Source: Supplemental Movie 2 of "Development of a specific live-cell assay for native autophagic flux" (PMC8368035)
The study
The authors use CRISPR/Cas9 to insert the photoconvertible fluorescent protein Dendra2 into the MAP1LC3B locus of human HEK293T cells, so that native LC3 carries the tag at its N-terminus. They use the cells to measure autophagic flux and to screen drugs. LC3 can be diffuse in the cytosol or incorporated into autophagosome membranes, and it is itself degraded by autophagy.

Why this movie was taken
It is part of the basic check of the new cell line, one of three movies comparing vehicle (DMSO), Torin1 and bafilomycin-A1. Here live Dendra2-LC3 HEK293T cells were imaged 6 h after adding 1 µM Torin1, an mTOR inhibitor used as an autophagy inducer. Single greyscale panel; brightness is Dendra2-LC3 fluorescence (presumably the green, unconverted form; the channel is not stated for the movie). Playback is 3x actual speed; the frame interval and total duration are not stated, and no clock is printed. Scale bar 10 µm.

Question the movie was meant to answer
How is Dendra2-LC3 distributed in cells treated with Torin1, and how does the signal behave over time?

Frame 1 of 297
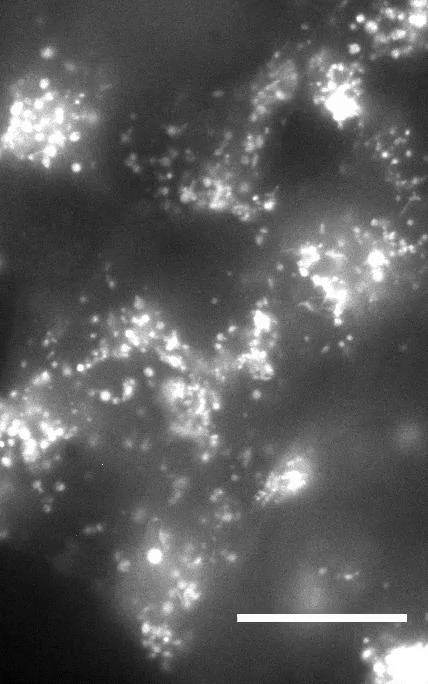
These HEK293T cells carry Dendra2 on LC3B made from its own gene, so the signal follows LC3 at native expression levels. LC3 normally moves between a soluble cytosolic pool and a lipidated pool, in which its C-terminal glycine is joined to phosphatidylethanolamine on growing autophagosome membranes; the N-terminal tag leaves that end free. Autophagosomes then travel along microtubules and fuse with lysosomes, where LC3 trapped inside is degraded along with the cargo. mTORC1 normally restrains this pathway by inhibiting ULK1 and TFEB, and Torin1 lifts that brake.

Six hours into the drug, much of the visible LC3 is on compartments: the cells hold many puncta, mostly 0.3 to 0.5 µm across and so close to the resolution limit, with a few reaching about 0.75 µm, over a weaker haze of cytosolic LC3 and out-of-focus light. That fits autophagosomes, with some autolysosomes probably among them. Many crowd into dense clusters beside darker areas that are probably nuclei, as expected if dynein gathers them near the centrosome, where lysosomes also collect under mTOR inhibition; others lie scattered toward the periphery. Puncta count alone cannot separate faster formation from slower clearance, and this frame has no vehicle control. The coming frames can show how these compartments move and whether their signal persists.

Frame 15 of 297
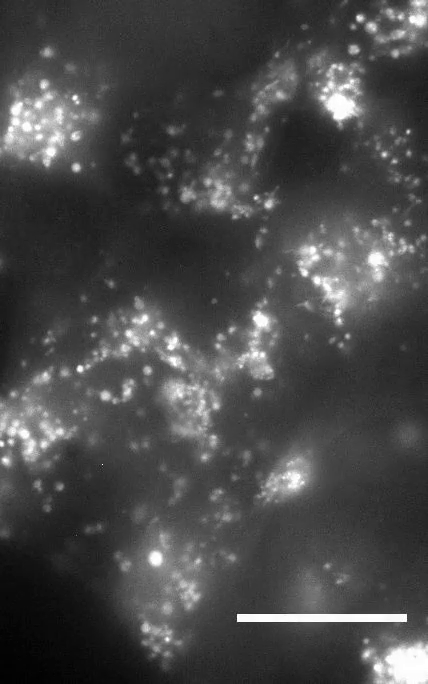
The autophagic compartments mostly hold their places over this short interval, but a few clearly travel. In the sparse cell above the scale bar, a bright LC3-positive body trailing a short tail moves about 0.5 µm toward the lower cell, while the round punctum beside it shifts nearly 0.4 µm the other way, so the cell is not simply drifting. Below the central cluster, two round puncta close from about 1 µm apart to roughly 0.75 µm. The juxtanuclear clusters keep their outlines, and the isolated bright body in the lower cell, about 0.75 µm wide, shifts by only a fraction of a micrometre. Most compartments are thus probably tethered, crowded or between runs on microtubules.

Dendra2-LC3 brightness falls by nearly a fifth in one step within the first few frames, in puncta, haze and background alike, then by only about 3% more. Lysosomal degradation should remove LC3 compartment by compartment, so an abrupt field-wide step is more likely a change in illumination or exposure, with slight photobleaching afterwards. It should not be read as autophagic flux.

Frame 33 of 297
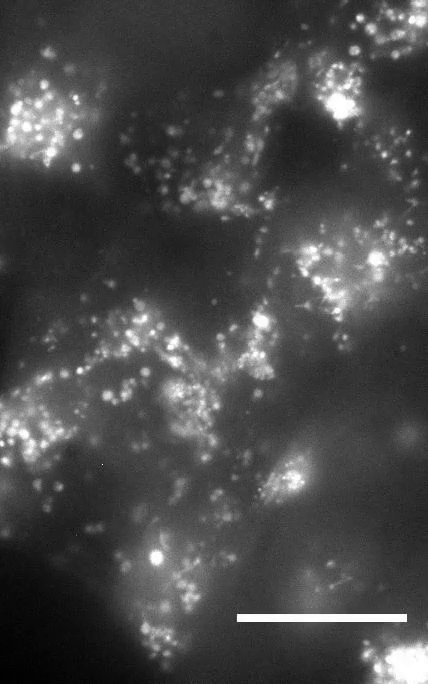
Most LC3-positive compartments stay anchored, but some membranes are drawn out, and one compartment separates into two. Between the upper-central and mid-right clusters, an oval compartment lengthens over successive images into a streak about 1 µm long; by the end a bright body lies some 0.6 µm from a fainter remnant. This could be fission, or one vesicle leaving another that had overlapped it. In the sparse cell above the scale bar, the travelling body moves about another 0.5 µm, and its curled tail straightens behind it into a thread of about 1.3 µm whose far end stays put. A moving body that pulls out a tail from a fixed end fits motor traction on a tethered membrane. Short spikes also project from the cluster at mid-right, some of them present from the start of the interval.

Kinesin or dynein pulling on autolysosomes could draw out such tubules, but tiny vesicles lined up on a microtubule would look similar. Autophagic lysosome reformation is a weaker fit, because its tubulation needs mTOR activity (PMC4585463), which Torin1 should oppose.

The clusters and large bodies persist, and Dendra2-LC3 brightens briefly across the whole field before returning to its earlier level, which is unlikely to be biological.

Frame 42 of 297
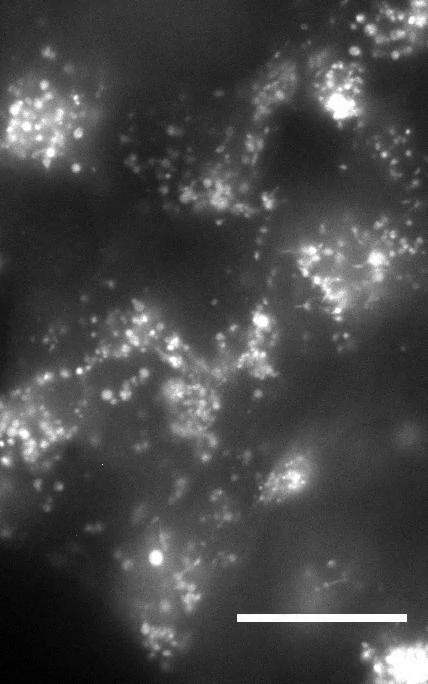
The LC3-positive threads persist, which favours tubules or small vesicles held on a track over vesicles caught in passing. In the sparse cell above the scale bar, the leading body moves about another 0.3 µm toward the lower cell, with its straight thread of about 1.3 µm still stretched behind it and a second small punctum just ahead. Between the upper-central and mid-right clusters, the two bodies that came out of the stretched compartment are now about 0.8 µm apart, so the separation is lasting.

In the mid-right cell, a short streak sharpens beside the large bright body. At that cell's edge the spikes keep their positions and roughly their lengths, and one retains a bead at its base. A fine streak also becomes clearer among the puncta of the lower cell, though a small focus change could have revealed it. Motors pulling on membrane against a fixed anchor could probably hold tubules like these, but closely spaced vesicles on one microtubule remain possible.

Elsewhere the clusters and large bodies shift only slightly. Dendra2-LC3 brightness is nearly steady, so no compartment shows clearance on this timescale.

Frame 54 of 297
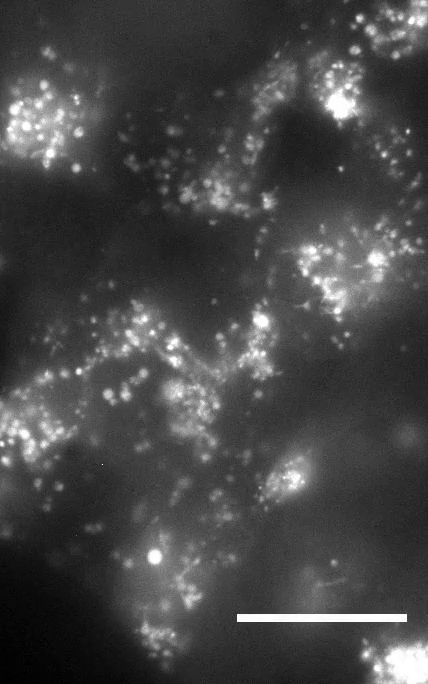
Most LC3-positive compartments remain anchored, while the thin LC3-positive structures keep remodelling. In the sparse cell above the scale bar, the thread lengthens to about 1.7 µm because its leading body moves on about 0.4 µm toward the lower cell while the trailing end hardly shifts. The body also dims as it enters the lower cell's haze, and the thread becomes a smoother, fainter line. Lengthening between a moving end and a fixed one slightly favours a continuous membrane tubule over a row of vesicles, although beads could have moved out of focus.

In the mid-right cell, the short streak beside the large bright body holds its place and the edge spikes persist; the streak could be a tubule from that body or a small carrier nearby. A fine process about 0.6 µm long now also leaves the lower edge of the central cluster.

Just below the mid-right cell, a few small puncta separate and change their spacing by fractions of a micrometre, consistent with short motor-driven steps or local jostling. In the lower cell, an elongated compartment becomes more beaded, but it is too blurred to call fission.

Clusters and large bodies persist at nearly steady Dendra2-LC3 brightness, so clearance is not evident.

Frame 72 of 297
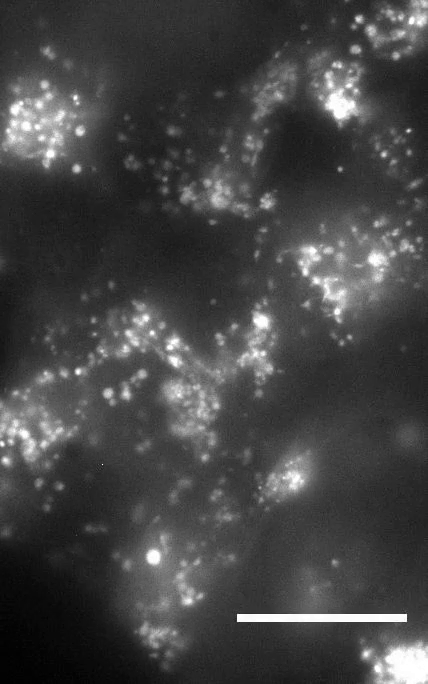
The thread in the sparse cell above the scale bar shortens from its trailing end, as expected if a stretched membrane tubule loses its anchor. It goes from about 1.7 to 1.1 µm as the trailing tip draws in, while the leading body still creeps toward the lower cell; by the end two spots mark its ends. No separate fragment is seen leaving, so this looks more like release and retraction than fission, though the thread could also be tilting out of focus.

In the gap beside the mid-right cell, a small punctum moves about 0.4 µm and reaches the tip of one edge spike, whose outer end bends to meet it. The bead now at the tip therefore arrived from outside, which favours a vesicle on a shared track over swelling of the spike itself. A spiky compartment just below loses its spike and becomes more compact.

The main clusters stay anchored. Dendra2-LC3 rises and falls only in the brief steps shared by the whole field, so these changes provide no measure of flux.

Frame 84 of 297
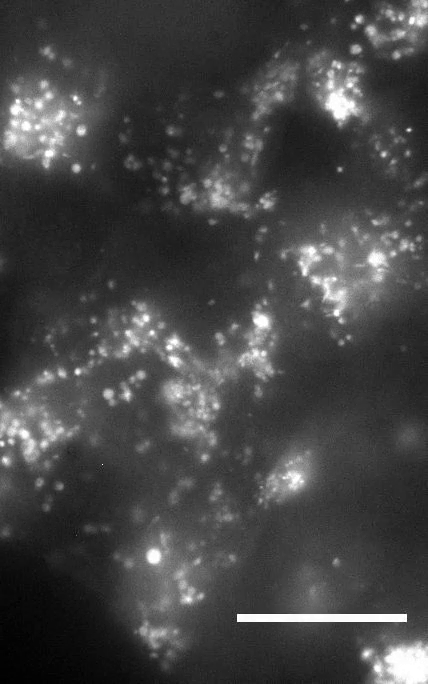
The thread in the sparse cell above the scale bar goes on shrinking and does not re-extend. Its faint outer tip draws in to less than 1 µm from the leading end and then merges with the lower cell's haze, which weakens a brief focus tilt and fits retraction, although dispersal into dim vesicles remains possible.

In the mid-right cell, the vesicle-like bead at the bent edge spike moves a further 0.4 µm or so along the spike toward the cluster. Because it came in from outside the spike, a vesicle stepping inward along that path is a better fit than tension drawing a tubule back. The streak beside the large bright body holds its position, while fine lines become clearer on the body's opposite side. This makes tubules from that body somewhat more plausible, but no continuous membrane link is resolved. Lower in the same cell, a small punctum separates more clearly from a bright one, which is not enough to call fission.

Elsewhere the compartments stay anchored at nearly steady Dendra2-LC3 brightness, with no evident clearance.

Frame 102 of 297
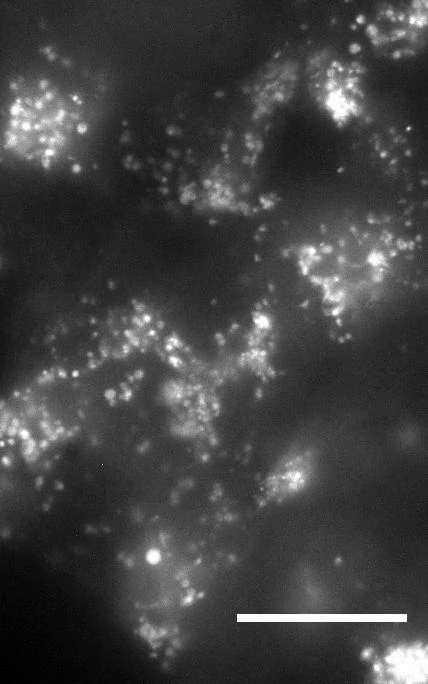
LC3-positive membrane is still being drawn into thin structures, now most clearly in the mid-right cell. Beside its large bright body, the straight streak holds steady at about half a micrometre for most of the interval, then gives way to a fainter, longer arc of about 1.5 µm that reaches toward a small punctum in the cell's interior. A line spanning two LC3-positive bodies fits a tubule stretched between them or a microtubule carrying vesicles, though neither junction is resolved. The thread in the sparse cell is no longer visible.

Along the mid-right cell's lower edge, short parallel streaks come and go, and a small LC3 body becomes distinct between the cluster and the outlying puncta. It may have been carried outward or pinched from the cluster, but no separation is resolved, and refocusing could also reveal it. In the lower cell, a faint streak also becomes visible again.

Most other compartments stay anchored at nearly steady Dendra2-LC3 brightness. Torin1-treated cells thus keep reshaping these membranes locally without visible clearance.

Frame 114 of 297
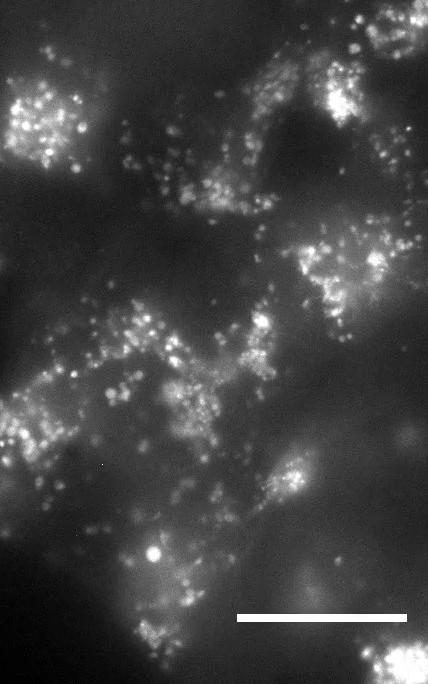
The small LC3-positive cluster above the scale bar sends a thin process outward, the clearest outgrowth so far. Puncta at its edge facing the lower cell first merge into a short streak, which then lengthens over successive images into a faint line of about 1.5 µm. Progressive extension from one end suggests that a motor is pulling a membrane tubule along a microtubule, probably from an autolysosome. Small vesicles leaving in file would look similar, and the base is too blurred to show whether the membrane is continuous.

Other thin structures are lost meanwhile. The arc beside the large bright body in the mid-right cell fades first at that body, leaving a faint remnant near the interior punctum, the streak in the lower cell fades away, and the spiky compartment below the mid-right cell becomes a smooth oval. Retraction would fit, though a slight focus change could hide the fainter lines.

The main clusters stay anchored and Dendra2-LC3 brightness holds, so membranes are being reshaped without visible clearance.

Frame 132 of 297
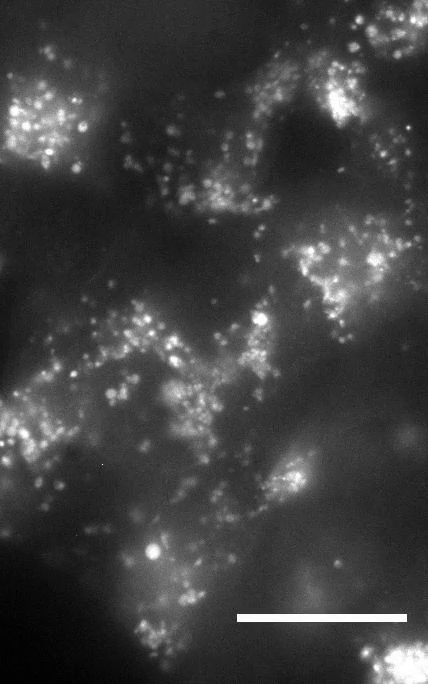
The thin process leaving the small cluster above the scale bar first grows a little further and then parts from its base. It reaches about 1.7 µm early in the interval, with one bright bead along it and a dimmer outer end. Later the stretch next to the cluster thins and disappears, and by the end a bead pair and the dim outer end lie clear of the cluster across a gap of a few tenths of a micrometre. That fits a tubule breaking near its base or vesicles that have left the cluster along one microtubule. A base moving out of focus would look similar, so fission is not established.

In the central cluster, the large bright body becomes rounder and more distinct from its neighbours. A small compartment beside it may have moved or merged, but no fusion is resolved. A small punctum also sharpens at the edge of the cluster above, possibly just by coming into focus.

The mid-right cell keeps its edge spike and thin, linked-looking outlines, and Dendra2-LC3 shows no loss beyond flicker and slight fading.

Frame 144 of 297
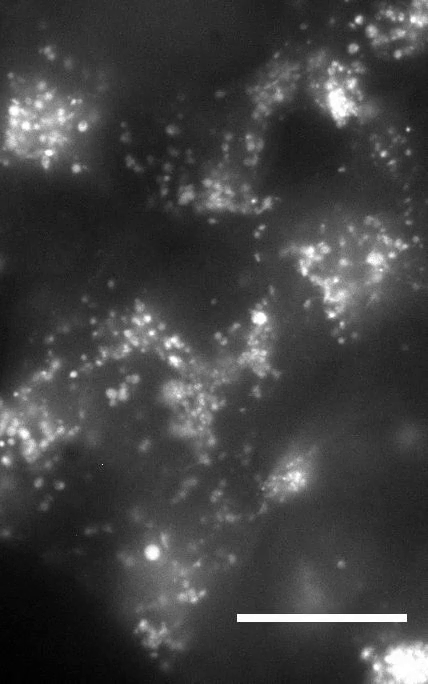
The LC3-positive compartments stay largely confined, moving locally rather than making long runs. Beside the central cluster, two large round bodies, clearly separate at the start of the movie, now touch, their centres about 0.75 µm apart. Docking is plausible, but both outlines remain, so fusion is not shown. The isolated punctum just above the scale bar shifts by about 0.2 µm, which could be a short motor-driven step or jostling in crowded cytoplasm.

The beads beside the small cluster above the scale bar remain on the path of the earlier process, still with a gap between them and the cluster, and the inner pair blurs into one broader body. No bead travels away, so they may still be held by a shared microtubule or by membrane too thin to see. In the mid-right cell, the edge spike persists but its bead becomes less distinct, perhaps by merging with the cluster or leaving focus.

The large bodies and main clusters persist with Dendra2-LC3 brightness nearly steady, so no clearance is evident.

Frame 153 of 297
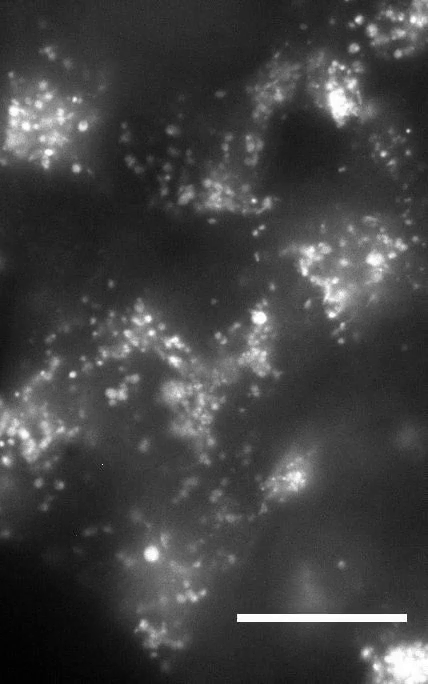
LC3-positive membrane is now being rearranged most clearly just outside the lower tip of the mid-right cell's cluster. A small compact punctum and a fainter one beside it, on the side toward the central cluster, are separate at first. The fainter one sharpens, and by the end the two form a slanted streak about 0.7 µm long. A neighbouring punctum barely moves, so the whole area is not simply drifting. Because both signals were present beforehand, two small vesicles coming into line is a better fit than one punctum being drawn out. A fine curved line also becomes clearer at the cluster tip, perhaps a thin tubule, though a slight focus change could reveal it.

Between the upper and mid-right clusters, a pair of small puncta stays about 0.5 µm apart, too close to the resolution limit to call fusion. The beads beside the small cluster above the scale bar stay near their earlier path. The large bodies persist at nearly steady Dendra2-LC3 brightness, with no visible clearance.

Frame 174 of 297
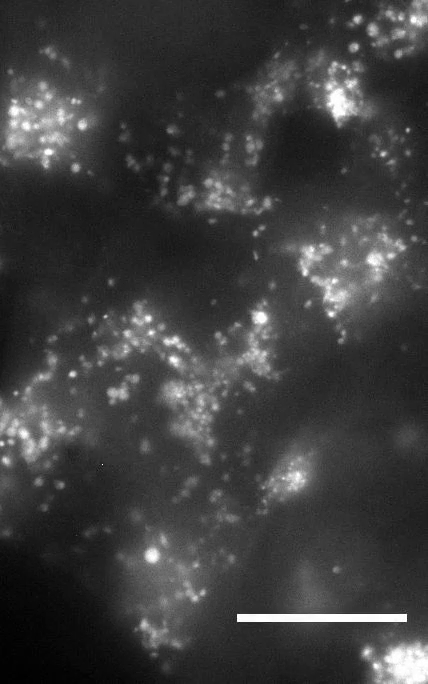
The LC3-positive compartments keep reorganising in place, and small peripheral ones move more than the crowded clusters. At the lower tip of the mid-right cell, the slanted streak comes apart: its compact punctum travels about 0.5 µm outward past the fainter one and reaches the neighbour beyond. The streak was therefore two vesicles, and independent movement of one of them suggests transport on a microtubule. Above the same cell's cluster, another small punctum begins to move along the cluster's upper edge.

The isolated punctum just above the scale bar drifts about 0.4 µm over several images while its neighbours stay put, so this is true movement, either slow transport or drag by moving cytoplasm. Below the central cluster, the closely joined pair turns from tilted to nearly upright as one unit, as expected for docked vesicles or one elongated compartment.

The rod between the upper and mid-right clusters persists, so it was not a momentary blur. In the lower cell, the beaded compartment bends and loses its end bead, perhaps by merging or leaving focus.

Large bodies and clusters persist, and Dendra2-LC3 fades only slightly and in step across cells, so clearance is still not visible.

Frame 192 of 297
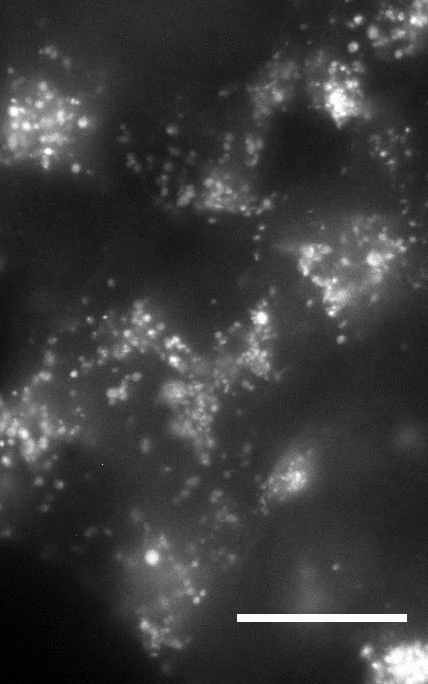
A small LC3-positive vesicle makes the clearest directed run so far, travelling about 0.9 µm along the upper edge of the mid-right cell toward the gap between clusters. It keeps its heading through successive images while its surroundings stay still, as expected for motor-driven transport on a microtubule.

At the lower tip of the same cell, the two outer puncta draw together, and by the end they form one compact, rounder body, with the fainter companion still clearly apart on the cluster side. This looks like docking of two vesicles. Actual fusion would need mixing of membrane or contents, which this single label cannot show.

Between the upper and mid-right clusters, two neighbouring puncta move only about 0.1 µm farther apart, little more than jostling, while the small rod below them keeps its elongated form. In the lower cell, the beaded compartment now resolves into two distinct bodies, which could be division or linked vesicles turning relative to each other.

The juxtanuclear clusters and large bodies persist, and Dendra2-LC3 brightness changes little beyond field-wide flicker, so this remodelling still gives no evidence of clearance.

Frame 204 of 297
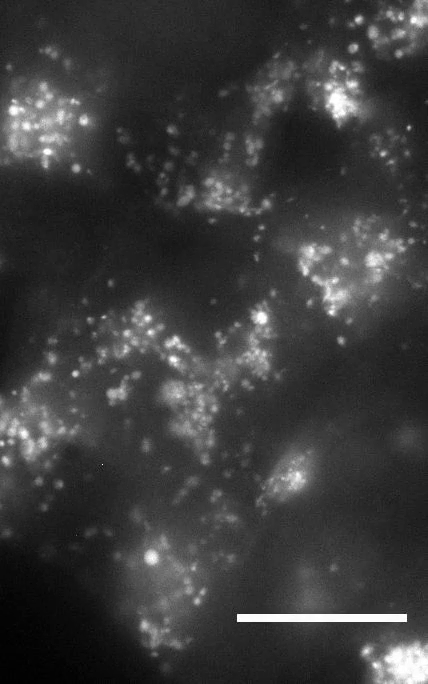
One small LC3-positive compartment moves away from its neighbour below the mid-right cell's cluster. The faint companion, already clearly apart from the compact outer body, shifts in steps by about 0.4 µm in all. It heads back toward the cluster and briefly looks drawn out, while the larger body stays nearly still. Movement of one partner alone rules out drift of the whole area and fits a separate small vesicle carried by a motor on a microtubule; a fragment budding from the body is unlikely, since the two were separate beforehand. The outer body stays a single compact signal for most of the interval, so its two puncta remain associated.

The vesicle that ran along the mid-right cell's upper edge slows and bends its path, adding about 0.35 µm. Elsewhere little reorganises. The puncta between the upper and mid-right clusters drift only slightly farther apart, and the lower cell's two bodies stay side by side. Large bodies and juxtanuclear clusters persist, with Dendra2-LC3 fading only slightly and in step across cells, so no compartment is seen being cleared.

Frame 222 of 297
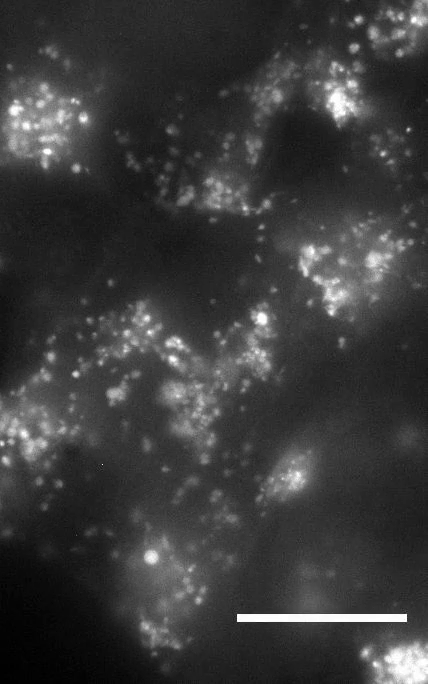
A few outlying LC3-positive compartments turn or shift on the spot, while the main clusters stay anchored. Outside the lower tip of the mid-right cell's cluster, the compact outer body becomes elongated and two-lobed early in the interval and keeps that shape. Since it was formed by two converging puncta, the return of two lobes suggests docked vesicles turning relative to each other more than completed fusion, though deformation of one membrane remains possible. The companion does not visibly return, but becomes fainter nearer the cluster. The rod between the upper and mid-right clusters keeps its length with only a slight change in tilt, as expected for a small compartment held at a microtubule.

The isolated punctum above the scale bar shifts by about 0.4 µm and dims. LC3 loss from that compartment is possible, but a nearby diffuse signal becomes more distinct, so movement in depth is at least as likely. The vesicle that ran along the mid-right cell's upper edge also fades from view.

Large bodies persist, and Dendra2-LC3 fades only slightly and in step across the cells, so clearance is still not demonstrated.

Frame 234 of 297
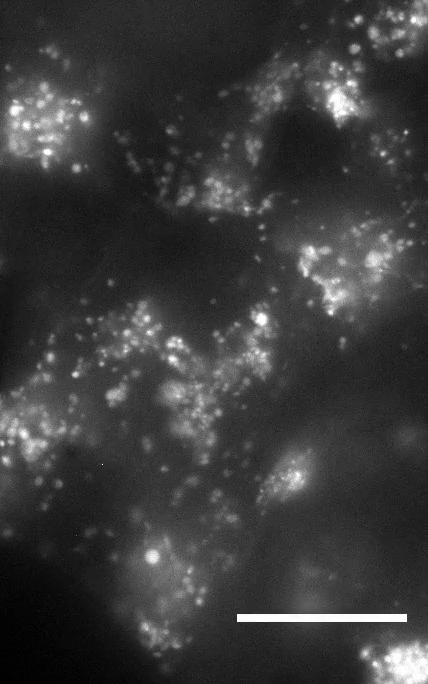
The LC3-positive compartments mostly stay confined, and little reorganises over this interval. The tilted, elongated signal below the central cluster keeps its position and orientation, looking at times like one streak and at others like two blurred lobes. Its persistence suggests a stable association, either two vesicles held together or one stretched compartment, but gives no evidence that fusion has been completed.

A small punctum becomes more distinct at the lower edge of the cluster to the left of the central one and stays visible. A short motor-driven step out of the crowd is possible, as is a small move into focus. In the upper-right sparse cell, the brightest small punctum shifts by only about 0.2 µm, no more than local jostling would produce.

The large bodies and juxtanuclear clusters persist at nearly steady Dendra2-LC3 brightness. Most compartments therefore appear tethered or crowded, and their turnover remains too slow, or too asynchronous, to see here.

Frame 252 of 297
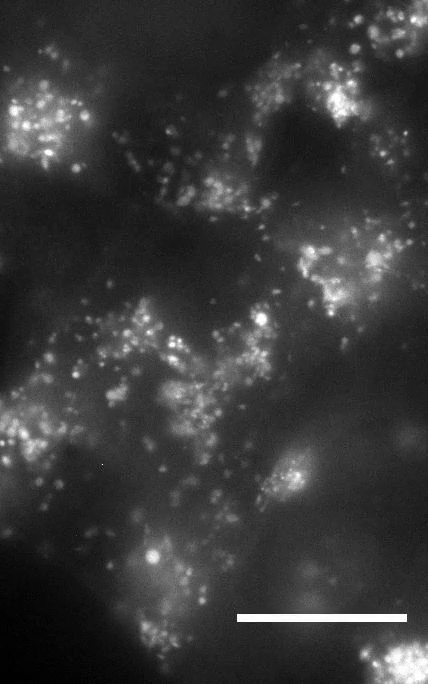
The outlying LC3-positive compartments keep turning or deforming in place, while the juxtanuclear clusters stay anchored. Between the central and mid-right clusters, a small, roughly round punctum becomes a short rod partway through the interval and keeps that shape with little net travel. It could be a flattened or tubular vesicle turning side-on, or a membrane stretched between a motor and an anchor. The persistence of the shape argues against a single blurred exposure.

Near the upper edge of the mid-right cell, small puncta rearrange into a short streak, consistent with vesicles lining up on a track, though they are too close to resolve. The two-lobed body below that cell's cluster keeps its form, so its parts stay associated, but neither fusion nor fission is shown. Fine lines still lie beside the large bright body.

The large bodies persist, and Dendra2-LC3 brightness varies only modestly and together across cells, so this continuing local remodelling still gives no measure of clearance.

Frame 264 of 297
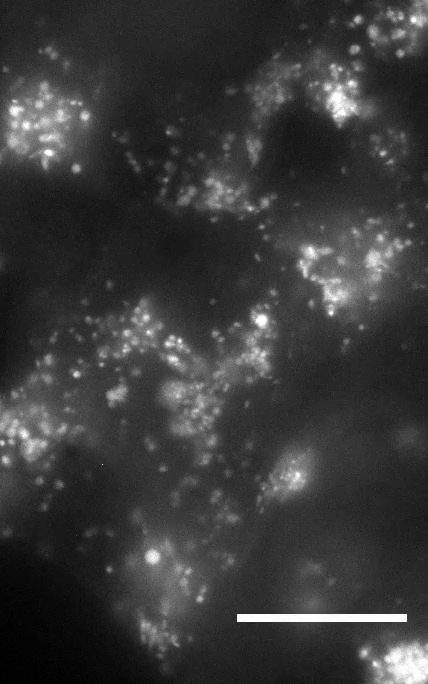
The LC3-positive compartments make only short excursions, and one of the recent shape changes reverses. Between the central and mid-right clusters, the small rod described in the last note holds its form at first, then becomes compact and rounder again with little net travel. This ready reversal fits a flattened vesicle turning end-on, or stretched membrane relaxing when a motor lets go, better than lasting elongation of the compartment.

To the right of the lower central cluster, a small punctum creeps about 0.3 µm away from it in one direction while its neighbours stay put, so slow motor-driven transport is plausible, though passive drag could do the same.

In the upper-right sparse cell, the brightest small punctum dims over successive images. Turnover of its LC3 is possible, but movement out of focus would look the same. The large bodies and juxtanuclear clusters persist, and their Dendra2-LC3 fades only slightly and together, as bleaching would, so clearance remains unproven.

